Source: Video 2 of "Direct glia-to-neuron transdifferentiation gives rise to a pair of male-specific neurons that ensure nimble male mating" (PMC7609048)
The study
The authors examine a pair of neurons in the tail of the adult male, called PHD, and ask where they come from, how they are wired, what activates them and what they do in mating.

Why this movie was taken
It is one of a set recording PHD activity in restrained males under different conditions. The male is an unc-51 mutant (lethargic) carrying a histamine-gated chloride channel, HisCl1, in muscle (myo-3 promoter), and is treated with 20 mM histamine to silence muscle; hence the label 'silenced muscle'. It is glued to an agarose pad without anaesthetic, and no outside stimulus is applied. Left: GCaMP6f, a calcium sensor expressed in PHD (oig-8 promoter; brighter when calcium rises). Right: RFP co-expressed in PHD as a reference; the muscle transgene also carries mCherry, so other red signal is expected. The label 'PHDs' marks the neurons. 63x objective, recorded at 20 frames per second and played at 100; the printed clock runs from 0 to 84 s. No scale bar.

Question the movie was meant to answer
How does the GCaMP signal in PHD behave over time when muscle is silenced?

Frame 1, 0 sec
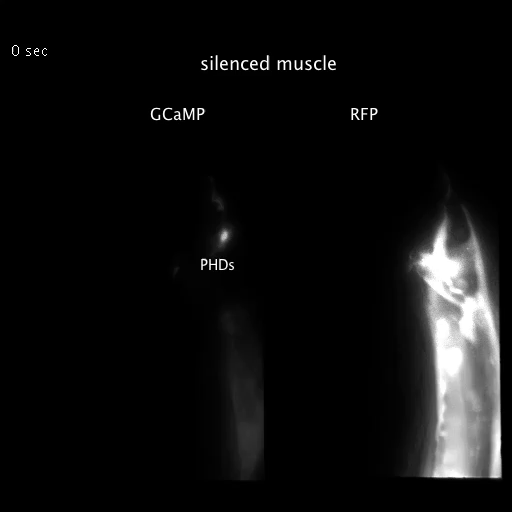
PHD is a pair of male-specific tail neurons, one on each side, which other work shows arise when phasmid socket glia turn into neurons. Each sends a dendrite into the tail and an axon into the circuits that control mating. Opening of calcium channels when a neuron depolarises would raise the calcium that GCaMP6f reports, over tenths of seconds to seconds. With the male glued down and given no outside stimulus, any activity could be intrinsic, driven by other neurons, or evoked by the tail's own contractions, as in a proprioceptor. Histamine should open HisCl1 and hold muscle near rest, so the experiment tests whether PHD activity depends on muscle.

At the start, a PHD cell body in the tail already gives a compact GCaMP signal, and a thinner signal toward the tail tip is probably its dendrite. A single frame cannot say whether this is resting calcium or an active state, and the two cell bodies are not clearly resolved. The muscle mCherry fills the body wall and the probable sex muscles around the cloaca, consistent with transgene expression; it does not show that they are silenced. It also swamps PHD's RFP, weakening that reference against movement or focus drift.

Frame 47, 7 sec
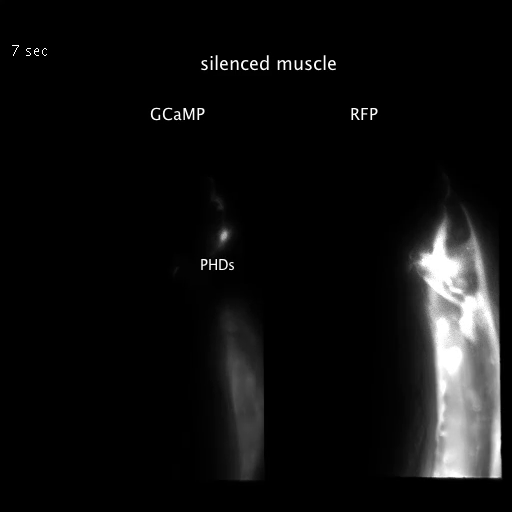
PHD shows no calcium transient over these seven seconds. Its cell body and probable dendrite lose about 10% of their GCaMP signal, smoothly and without any step, which does not look like a response. The mCherry-filled body wall and sex muscles hold their shape, as expected if HisCl1 keeps them near rest, though glue and the lethargic unc-51 background could also account for this.

The clear events are outside PHD, in a broad tissue farther forward in the body. A small calcium rise comes first, at 3–4 s: the more anterior segment brightens by about a quarter and the tail end of the tissue brightens too, while the stretch between them barely changes. A much stronger rise follows from about 6 s, starting in the middle of the segment nearer the tail and reaching its tail end by 7 s. RFP and the body outline barely change, so calcium is more likely than movement or focus drift. The tissue is probably intestine with off-target GCaMP expression: a companion recording of an unsilenced unc-51 male shows large calcium waves in a granular, gut-like tissue in the same place, and male defecation, like the hermaphrodite's, is initiated by an intestinal calcium wave (PMC5295609). PHD responds to neither rise.

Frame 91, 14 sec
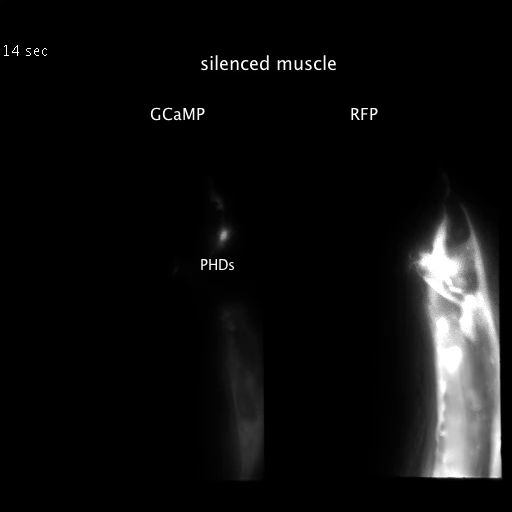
PHD gives no response while the neighbouring tissue completes a calcium transient. The GCaMP signal of its cell body and probable dendrite falls steadily by a further 13% or so, with no bump or dip as calcium rises and falls next door.

In that tissue, calcium rises next in a more anterior segment, which brightens by 8 s behind a sharp border and peaks at about 9.5 s, just over a second after the stretch nearer the tail, which is by then fading. Both then decline gradually, and by 14 s most of the added signal is gone. The sharp border looks like a boundary between cells, and the forward spread strengthens the intestinal reading: in other work, calcium signals arise periodically in posterior intestinal cells and waves sweep forward along the gut, driven by IP3-receptor calcium release, although waves in the opposite direction also occur (PMC2409367). The slower fall probably reflects calcium pumping back into stores.

Such waves normally trigger posterior body-wall contraction through proton release (PMC9120479). The mCherry-marked muscle shows none here, consistent with HisCl1 silencing, although glue could hide a weak contraction.

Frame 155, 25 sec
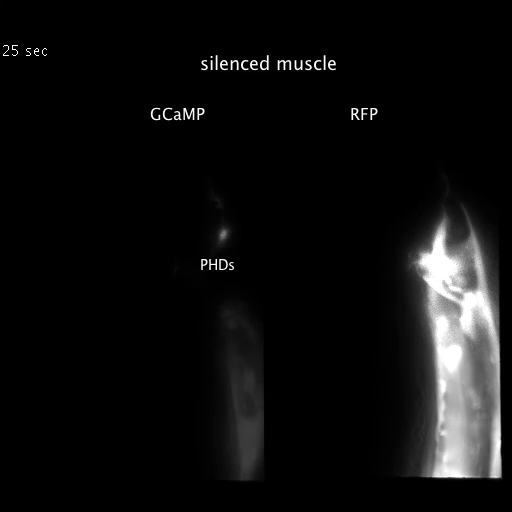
PHD shows no transient over these eleven seconds, but its signal is not level: GCaMP in the cell body and probable dendrite falls smoothly by about a fifth. A one-way decline like this could be photobleaching, slow focus drift or a real fall in calcium, and nothing here separates them. The mCherry-marked muscle keeps its shape, so the absence of PHD transients still coincides with a nearly still tail.

The neighbouring tissue finishes recovering, then calcium rises again. Its signal settles to a low plateau by about 20 s, turns up at about 24 s, and by 25 s has roughly doubled on both sides of the cell-like border, while RFP barely changes. The two segments rise within about half a second of each other, so this release looks more synchronous than the first and shows no clear tail-to-head spread.

The new rise starts roughly 18 s after the first, well short of the 45–50 s defecation period of other work (PMC2409367). That argues against a regular defecation rhythm rather than against intestine: in the companion unsilenced unc-51 male, the gut-like tissue also makes smaller rises 10–20 s apart between its large waves.

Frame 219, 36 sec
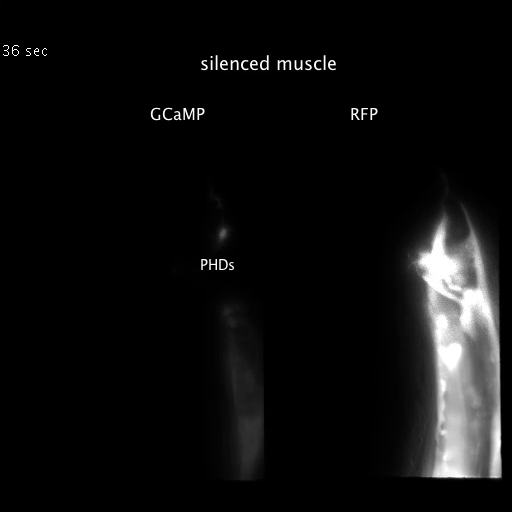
PHD makes no transient through a further eleven seconds, while the GCaMP signal of its cell body and probable dendrite falls by about another quarter. The mCherry-marked muscle keeps its shape apart from a slow creep, so a PHD without transients still goes with a nearly still tail. This fits PHD activity depending on muscle contraction, but within this movie alone a neuron that is simply inactive would look the same.

In the neighbouring tissue, the calcium rise that began at 24 s peaks at 26–27 s on both sides of the cell-like border, at roughly two and a half times its starting signal. Relative to the dimmer level it started from, this is as large a rise as the first, so it was a full release shared by both segments. It falls by 28–30 s.

A separate, weaker rise follows: the tail end brightens at about 31 s, the middle at 32 s and the more anterior segment at about 33 s, with a peak near 34 s some 30% above the level before it. The tail-to-head order suggests release starting in the posterior cell and recruiting its neighbour. It comes only 7–8 s after the previous peak, and its small size may mean that stores or IP3 receptors had not yet recovered, though this is a guess. PHD follows neither rise.

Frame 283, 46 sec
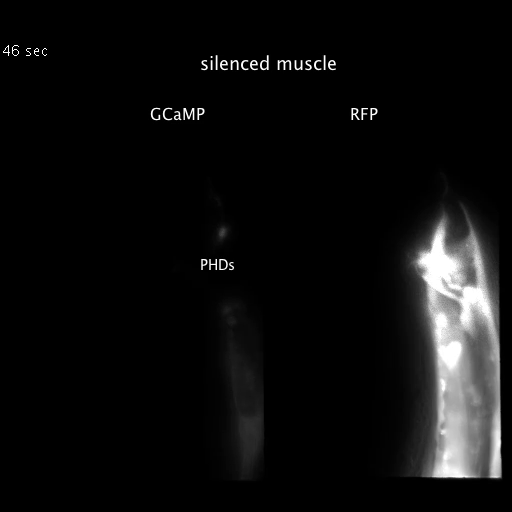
PHD makes no transient in these ten seconds, but the GCaMP signal of its cell body falls by more than a quarter and that of the probable dendrite by about a third. The mCherry-marked muscle holds its arrangement apart from a slow creep, extending the pairing of a PHD without transients with a nearly still tail to 46 s.

The neighbouring tissue produces another calcium rise, to roughly one and a half times its level before it. The tail end and a patch in the segment nearer the tail brighten at 38–39 s, the more anterior segment across the cell-like border follows at about 40–41 s, both are brightest near 42 s, and both have fallen most of the way back by 46 s. The tail-to-head order matches the strong wave at 8 s and the weak rise at 34 s, suggesting that calcium release often starts in the posterior cell and then recruits its neighbour, probably through gap junctions if this is intestine.

With peaks near 8, 26, 34 and 42 s, release recurs at intervals of 8 to 18 s, which is irregular rather than rhythmic. PHD follows none of them, which argues against strong drive from this tissue while muscle is still.

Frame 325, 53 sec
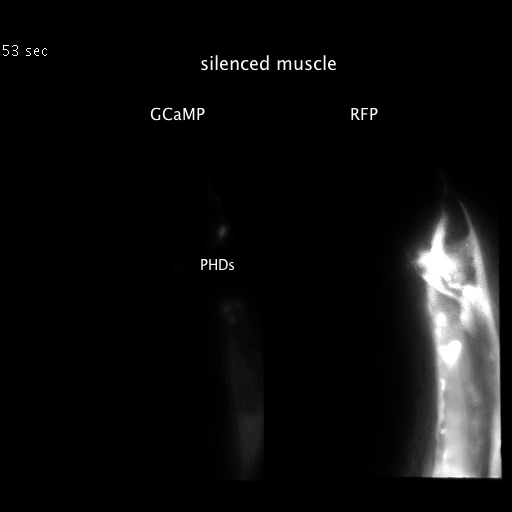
PHD makes no clear calcium transient, and its GCaMP signal keeps falling: the cell body loses about a quarter in the six seconds to 52–53 s, with a first slight upturn at its centre in the last half second. The mCherry-dominated RFP channel dims by only a few percent, and the neighbouring tissue's GCaMP near its resting level has lost far less than PHD since the start. Bleaching common to the whole field is therefore unlikely to explain all of PHD's loss; focus drift or a real fall in PHD calcium probably contributes. The body wall and sex muscles keep their shape until the last moment, so the tail is still nearly quiet.

The neighbouring tissue is recovering and starts no new rise. Both segments decline together by roughly a quarter to a third and level off by about 51–53 s. The segment farther from the tail stays the brighter side of the cell-like border, as it has been at rest since the start, so this difference probably reflects more sensor or thicker tissue there rather than slower calcium clearance.

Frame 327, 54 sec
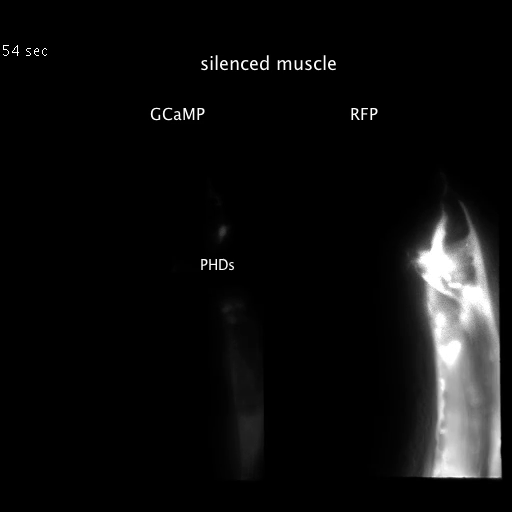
PHD comes abruptly into sharper focus as the quiet tail makes a small, sudden movement. Between 53 and 54 s the mCherry-marked strands near the cloaca change arrangement, the muscle mass beside them looks broader, and internal structures blur or sharpen. Most landmarks barely shift along the body, so this is probably a slight roll or a change in depth rather than a strong shortening.

The centre of the PHD cell body brightens by about a tenth within a third of a second, its outline becomes crisper and a short process stands out from it, while the light summed over the cell hardly changes. That is what refocusing does: the same light gathers into a smaller image. It is not good evidence for a calcium rise, and it suggests that some of PHD's earlier fading at the centre was slow loss of focus. A weak residual contraction, for example in muscle that HisCl1 silences incompletely, could have caused the movement, but passive slip would look similar. If muscle did contract, it evoked no clear immediate response; a delayed one remains possible.

The neighbouring tissue starts no new calcium rise, so nothing here ties the movement to a calcium wave.

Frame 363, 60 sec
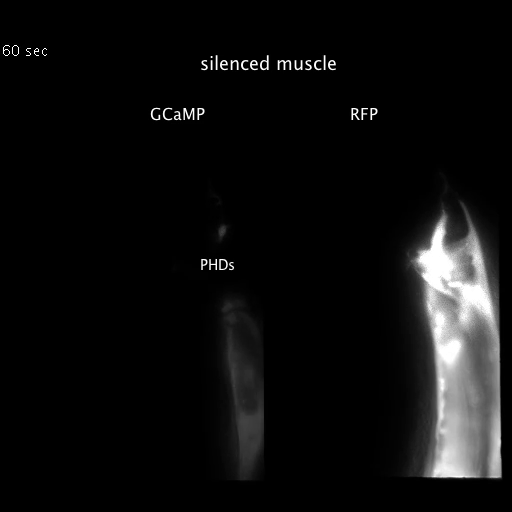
PHD brightens slightly after the small movement, then resumes its decline. The centre of its cell body gains about another 10% by 57 s, but the light summed over the cell gains only about 5%, and by 60 s both are back near their 54 s level. The mCherry strands near the cloaca are still settling until about 56 s, so continued refocusing probably explains most of this; a small delayed calcium response cannot be excluded, but it would be tiny and slow. The strands keep their new arrangement rather than springing back, which favours a passive slip or focus shift over a brief muscle twitch, although a sustained weak contraction is still possible.

The neighbouring tissue begins another calcium rise. From about 57–58 s both segments brighten almost together, and by 60 s the one nearer the tail has more than doubled its signal, most strongly along its edge and middle stretch; a zone beside the cell-like border stays relatively dim but brightens too. Muscle mCherry does not increase, so this is probably calcium release. The near-synchrony resembles the rise at 26 s rather than the tail-to-head spread at 8, 34 and 42 s. PHD is falling, not rising, as this tissue brightens.

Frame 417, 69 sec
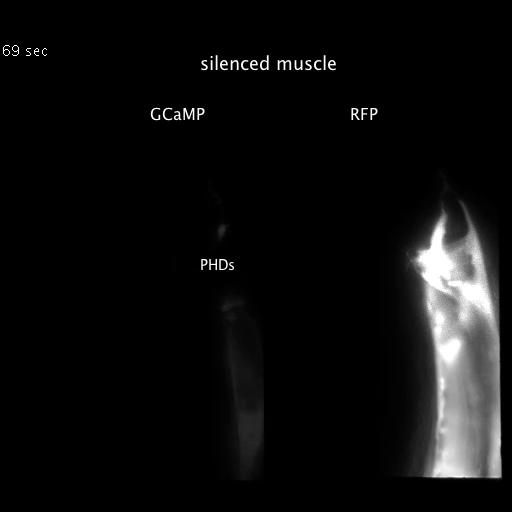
PHD shows no transient over nine more seconds; the GCaMP signal of its cell body falls steadily by about a quarter and its probable dendrite fades in parallel. The mCherry-marked muscle holds its shape apart from a slow creep. The strands near the cloaca still have not sprung back 15 s after the small movement, which makes a brief twitch unlikely and a passive slip or focus shift more likely.

The neighbouring tissue completes its calcium rise. GCaMP signal peaks at about 61 s in both segments, at roughly twice or more its resting level, falls fastest between about 62 and 65 s, then declines slowly toward rest by 69 s. The two segments rose and fall nearly together, so the release reached both; the more anterior one stays brighter across the cell-like border, as it does at rest. Clearance from the cytosol, probably into stores, would explain the fall.

Peaks near 8, 26, 34, 42 and 61 s are separated by about 8 to 19 s, so release is recurrent but irregular, and faster than the usual defecation cycle.

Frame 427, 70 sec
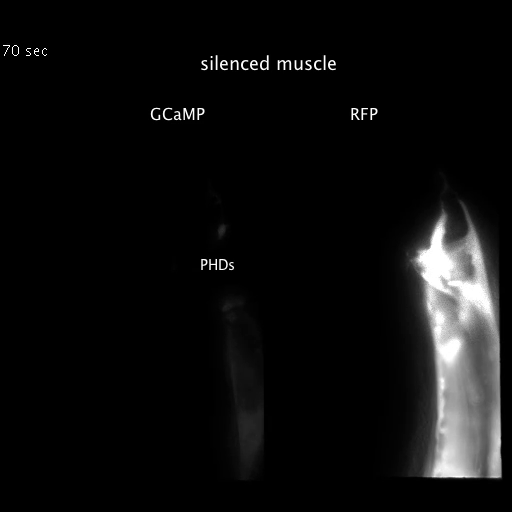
PHD shows no calcium transient over this second; its GCaMP signal slips by about 5%, on the same slow decline as before. The mCherry-marked muscle around the cloaca and along the body wall holds its shape, so there is no visible contraction for PHD to respond to. One more quiet second adds little to the case that PHD activity depends on muscle.

The neighbouring tissue is still settling after its last rise. Both segments dim by about 5–10%, continuing their slow return to rest, and the cell-like border between them is as sharp as before. No new calcium rise begins in either one.

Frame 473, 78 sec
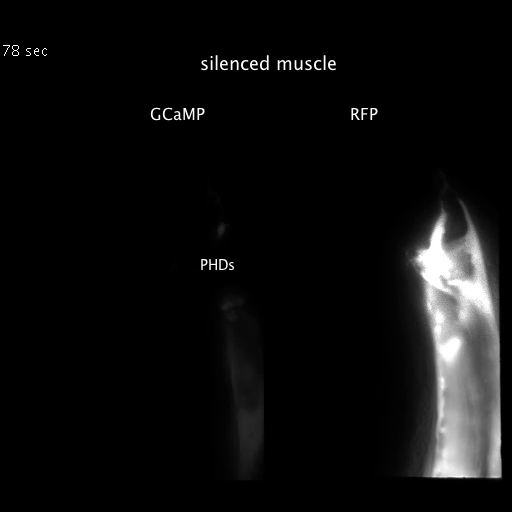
PHD shows no transient for eight more seconds; its cell body loses about another 13% of its GCaMP signal on the same smooth decline. The mCherry-marked body wall and sex muscles keep their shape, so PHD still has no visible contraction to respond to. A trace without transients cannot by itself separate a neuron deprived of muscle-driven input from one that is simply inactive.

The neighbouring tissue reaches its resting level, then begins to release calcium again. Both segments are nearly flat from about 72 to 76 s, with the more anterior one brighter across the cell-like border as usual. From about 77 s the signal turns up, and by 78 s the segment nearer the tail is some 20% above its resting level. This is only an onset, but it comes about 17 s after the last peak, within the range of earlier intervals.

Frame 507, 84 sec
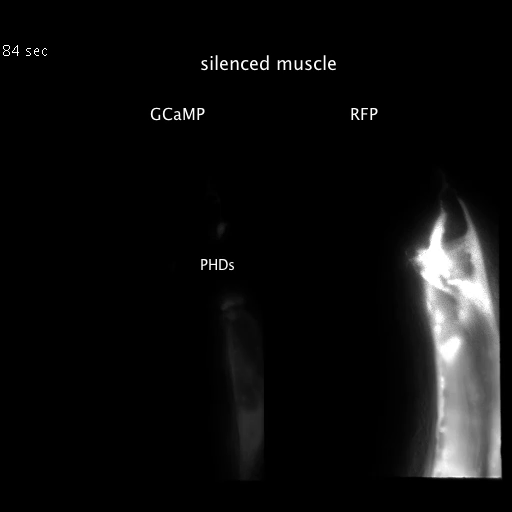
PHD reaches 84 s without a clear calcium transient. Its cell body loses a further fifth or so of its GCaMP signal in these six seconds and now has about 15% of the brightness it started with, so it has faded throughout rather than held a baseline. The mCherry-marked muscle keeps its shape apart from the slow creep, so a PHD without transients still sits in a nearly still tail. This fits PHD being activated by muscle contraction, as a proprioceptor would be. In the companion unc-51 male given histamine but lacking HisCl1, PHD does make transients, so neither the mutation nor histamine alone abolishes them.

The neighbouring tissue completes another calcium rise. Both segments brighten together at about 79 s, peak at 80–81 s at nearly twice the resting signal in the one nearer the tail, and have largely faded by 83–84 s, while RFP hardly changes. It peaks about 19 s after the last one, as the 61 s rise did after the 42 s rise, but the earlier intervals of about 8 s keep this from being a fixed rhythm. It is faster than the usual defecation cycle, so if the tissue is intestine, as seems most likely, it is releasing calcium irregularly.

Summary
PHD is a pair of male tail neurons in which GCaMP6f reports calcium entering during depolarisation. Histamine should open HisCl1 and hold muscle near rest, removing contraction as a stimulus. The visible PHD cell body makes no clear transient, but it is far from steady: its GCaMP signal falls smoothly by about three quarters in the first 52 s and by about 85% by 84 s. Over the same 84 s the muscle mCherry that is not saturated falls by about a quarter or less, and the neighbouring tissue's resting GCaMP by roughly 40%. Shared bleaching therefore probably explains only part of PHD's fall; focus drift or a real decline in calcium would have to supply the rest.

The mCherry-marked muscle makes no obvious strong contraction, but it is not perfectly still: strands near the cloaca rearrange abruptly at 53–54 s, and internal structures creep toward the tail tip. At the abrupt shift PHD becomes sharper, and its centre brightens by about a third by 57 s while its summed light rises by only about 8%. Refocusing probably explains most of this.

A neighbouring tissue, most likely intestine, is active. A small rise at 4 s precedes a strong one that peaks at 8–9 s; others peak near 26, 34, 42, 61 and 80 s. PHD follows none of them, so its lack of transients is not shared by the whole tail.

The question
With muscle silenced, PHD's GCaMP signal shows no clear transient; it declines from 0 through 53 s, steps up slightly with the focus shift at 54–57 s, then declines again to 84 s, and the few remaining seconds add nothing new. The movie answers this clearly for the visible cell body, and only partly for the pair, because the second cell body is not resolved. Slow or very small changes remain uncertain, since muscle mCherry swamps PHD's RFP and prevents a clean ratio.

The companion recordings supply the comparison. A second silenced male, with both cell bodies resolved, shows the same smooth decline. A wild-type male and a histamine-treated unc-51 male without HisCl1 both show PHD transients while PHD's RFP changes little. This makes an effect of histamine or unc-51 alone unlikely and supports a need for active muscle, though with one or two animals per condition, and without showing that contraction itself is the stimulus.

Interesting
1. The neighbouring tissue releases calcium at irregular intervals, mostly 8 to 19 s. The rises at 8, 34 and 42 s reach the tail-side segment before the more anterior one; those at 26, 61 and 80 s are nearly synchronous. The unsilenced unc-51 male has a granular, gut-like tissue in the same place with large calcium waves 65 s apart and smaller rises between, which makes intestine more likely than vas deferens. Confidence is good for the rises, moderate for the tissue and low for any rhythm. Intestine-specific GCaMP, longer recordings and IP3-receptor (itr-1) mutants would test it.

2. In that unsilenced male, PHD brightens during or within a second or two of both large gut waves, and also during tail movements without one; here, strong tissue rises evoke nothing. Defecation waves normally make posterior muscle contract (PMC9120479), so PHD may sense that contraction. Two coincidences make this a low-confidence idea; recording gut, muscle and PHD together would test it.

3. PHD's fall may be partly real. In the unsilenced unc-51 male, PHD GCaMP drops by about 70% from 15 to 42 s while its RFP loses less than a tenth, so an initially raised calcium level can decay after recording starts, perhaps after handling or the onset of light. Confidence is low here, because refocusing at 54 s shows that depth matters; a muscle transgene without mCherry would allow a ratio.

4. PHD and internal muscle landmarks creep toward the tail tip, PHD by nearly one cell-body width. Muscle may be relaxing, or the animal slipping. Confidence is good for the drift and low for its cause; tracking landmarks with and without histamine would test this.

